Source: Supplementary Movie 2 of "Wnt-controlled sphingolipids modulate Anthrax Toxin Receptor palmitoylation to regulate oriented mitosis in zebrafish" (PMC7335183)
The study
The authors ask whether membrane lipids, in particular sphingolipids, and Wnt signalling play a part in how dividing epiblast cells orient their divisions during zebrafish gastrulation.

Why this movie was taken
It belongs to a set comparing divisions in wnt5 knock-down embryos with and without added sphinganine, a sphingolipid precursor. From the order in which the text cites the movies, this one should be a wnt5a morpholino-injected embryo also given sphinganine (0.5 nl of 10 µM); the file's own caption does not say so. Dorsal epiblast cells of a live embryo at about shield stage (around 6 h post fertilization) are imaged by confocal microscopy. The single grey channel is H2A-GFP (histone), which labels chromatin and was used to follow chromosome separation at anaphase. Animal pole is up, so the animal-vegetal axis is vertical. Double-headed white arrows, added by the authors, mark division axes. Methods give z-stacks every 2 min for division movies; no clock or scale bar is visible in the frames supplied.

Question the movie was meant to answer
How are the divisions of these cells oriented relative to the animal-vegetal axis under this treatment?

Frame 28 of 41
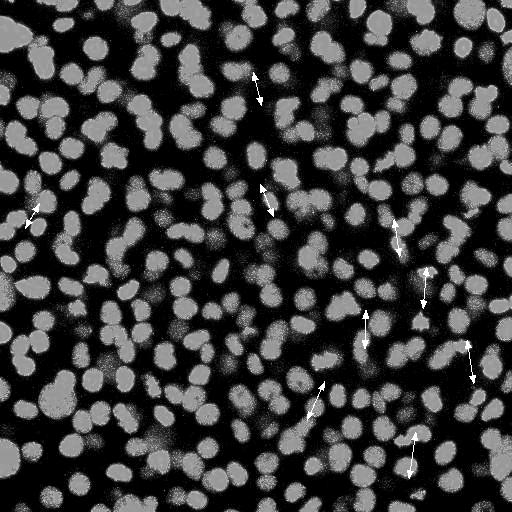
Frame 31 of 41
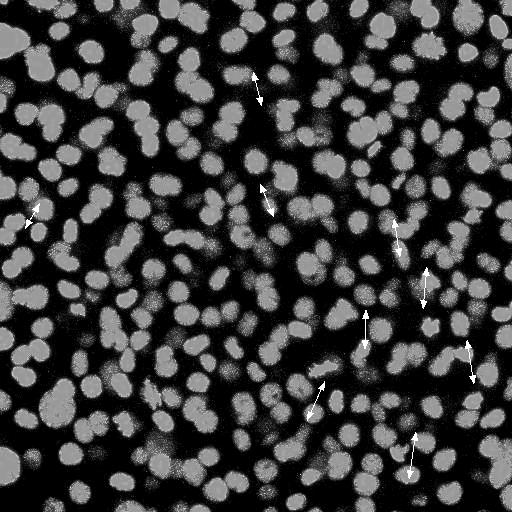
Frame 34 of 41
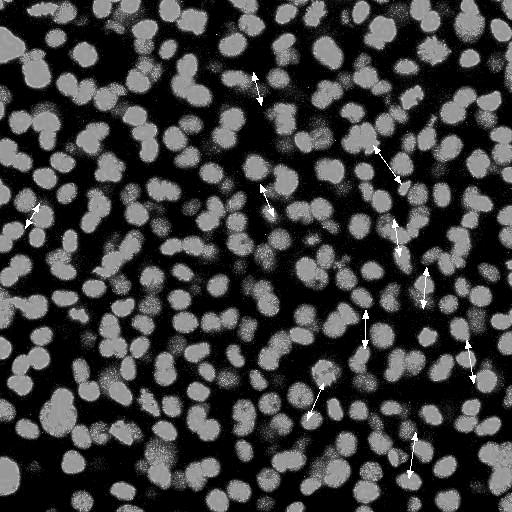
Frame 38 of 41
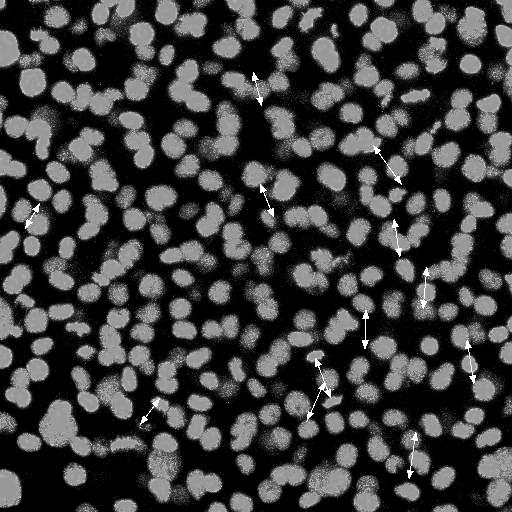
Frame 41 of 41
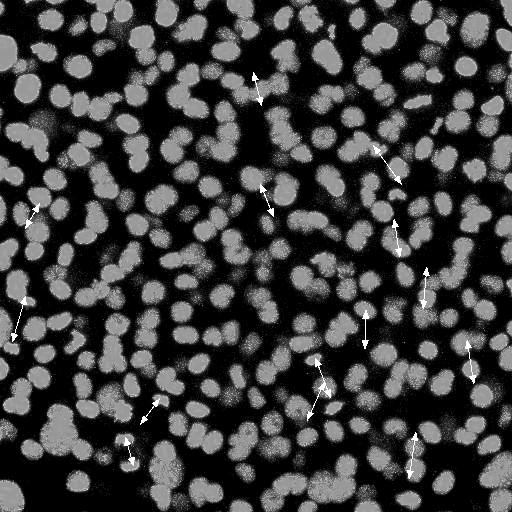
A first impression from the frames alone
A plate that predicted a transverse division becomes a rosette and separates obliquely within about two frames. Seen: at frame 35 the chromosomes form a narrow bar almost parallel to the animal-vegetal axis. At frame 36 they form a granular cluster with dark gaps. By frame 37 two sets lie obliquely, the vegetal one faint and ring-like, and the authors mark about 35° at frame 38. Established: a plate is a bar edge-on and a rosette face-on, and the spindle lies perpendicular to it. Inference: the spindle may have swung through depth rather than within the sheet, very late, reaching a more animal-vegetal axis at or during anaphase. Late reorientation in 3D would be missed by angles measured in projection.

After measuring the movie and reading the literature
One dividing cell's axis turns late
In one zebrafish embryo cell, chromosomes lined up for a mostly sideways division, but after the two sets parted the line between them appeared to turn toward the embryo's long axis while one set faded out of view; other cells in the same movie show no shared trend.

The key test failed its controls: a directional scan meant to show that frame 36 holds two parting chromosome sets gives similar values in interphase nuclei and metaphase plates (62 nuclei, median 0.81). I withdraw it. Frame 36 cannot be staged by measurement, and depth cannot be tested from one image per time point.

What is seen is one cell. For seven frames its chromosomes form a bar whose perpendicular lies 57-70 degrees off the animal-vegetal axis, mean about 64. At frame 36 there is a granular cluster with gaps. At frame 37 two sets lie 23 pixels apart along -51 degrees, stable to 2 degrees however measured. The line then reads about -40 and -22 in the next two frames. The authors drew -36. Surrounding nuclei rotate less than one degree.

This alters the first reading. The change from bar to first clear separation is modest: 13 degrees from the mean plate, and plates in this movie can jump by up to 33 degrees in a frame. Most of the turn, about 28 degrees, comes after the sets part, while the lower set fades from 116 to 29 grey levels and its sister does not. Either the pair tilted in depth or one daughter sank and slid; the images cannot say which. The last angle rests on a nearly invisible set.

A rounded frame between bar and two sets is common: by eye 7 of 12 readable divisions here, about 3 of 5 in Movie 1 and about 10 of 12 in Movie 5. It also precedes separation within the sheet (#10), so it is no sign by itself of a swing through depth. Early anaphase is the likelier reading, not a proven one.

There is no shared trend. After separation, of 11 other divisions in this movie, 5 moved toward the animal-vegetal axis, 5 away and 1 did not change. A cell with a smaller turn exists in Movie 1, without sphinganine, so no treatment effect is claimed. One spindle in Movie 15 moved about 10 degrees in its last 11 frames.

The paper explains spindle rotation in these cells by Antxr2a, RhoA and Diaphanous and plots large directed turns. Its division angles use x and y only, and Figs 2 and 4 show final angles. Reorientation after anaphase onset is known in mouse epidermis. What is left is one cell with an uncertain late turn and a caution about which frame is scored. Fast 3D imaging with pole markers would decide.

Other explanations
1) Plate swung face-on through depth at frame 36 (reader's reading), about 15%. For: rounded outline, later fading of one set; my test against it failed. Against: sets 23 px apart in projection one frame later; rounded frames occur in 7 of 12 divisions, including ones that separate in-plane. 
2) No rotation of the spindle: a clipped or irregular plate misreported the axis, and the sinking daughter moved sideways after separation, about 20%. For: only 6 to 19 deg between plate and f37 axis; one set leaves focus. Against: narrow bar, normal within -57 to -70 for seven frames. 
3) The f38-39 change is an error on a faint set or a different object: about 5% as the whole explanation, a likely contributor. 
4) Tissue shear: under 1 deg measured, negligible.

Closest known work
Nearest: PMC7335183 (source, opened): same cells, spindle turns toward A-V with sphinganine; final chromatin angles only. Left as new: one cell whose projected axis changes about 28 deg after the chromatids part. 
PMC6959978 (opened): mouse epidermis, oblique axes reorient after anaphase onset, generally within 30 min. Same: axis not final at anaphase onset. Different: tissue, relative to basement membrane, slower. It already establishes the kind. 
PMC11165716 (opened): Drosophila embryo, cell long axis rotates about 7-30 deg in anaphase toward spindle and division axis; in neurectoderm the metaphase spindle already predicts the division axis. 
PMC5839792 (opened): Xenopus epithelia, slow metaphase spindle rotation before anaphase. 
The authors' earlier work (their ref. 5) was not found in my search and not read.

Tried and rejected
Dip scan as proof of early anaphase at frame 36: withdrawn, fails its own controls. 'Both sets stay bright in other divisions': measured in three only (#1, #10, #12), and #1's lower set fades later (f14 on), as does a set of Movie 1 #8, so fading is not unique. 'Nearly every division has the rounded frame': corrected to 7 of 12. A general late turn to A-V: after clear separation, of 11 other Movie 2 divisions 5 moved toward A-V (#1, #6, #7, #10, #13; 4-16 deg), 5 away (#0, #3, #5, #9, #12; 2-10) and 1 did not change (#4), so no trend. From last plate to last frame, 7 of 9 moved toward and 2 away, but cells starting off-axis can regress. Movie 5: #16 turned away by about 18, #22 toward by about 15. Movie 1: #9 toward by roughly 17-24, #3 away by about 11, #12 toward by about 16. A sphinganine effect: #9 in Movie 1, without sphinganine, resembles this cell; its last plate angle is threshold-dependent (-65 to -90). Component segmentation used because the percentile fit merged a neighbour.

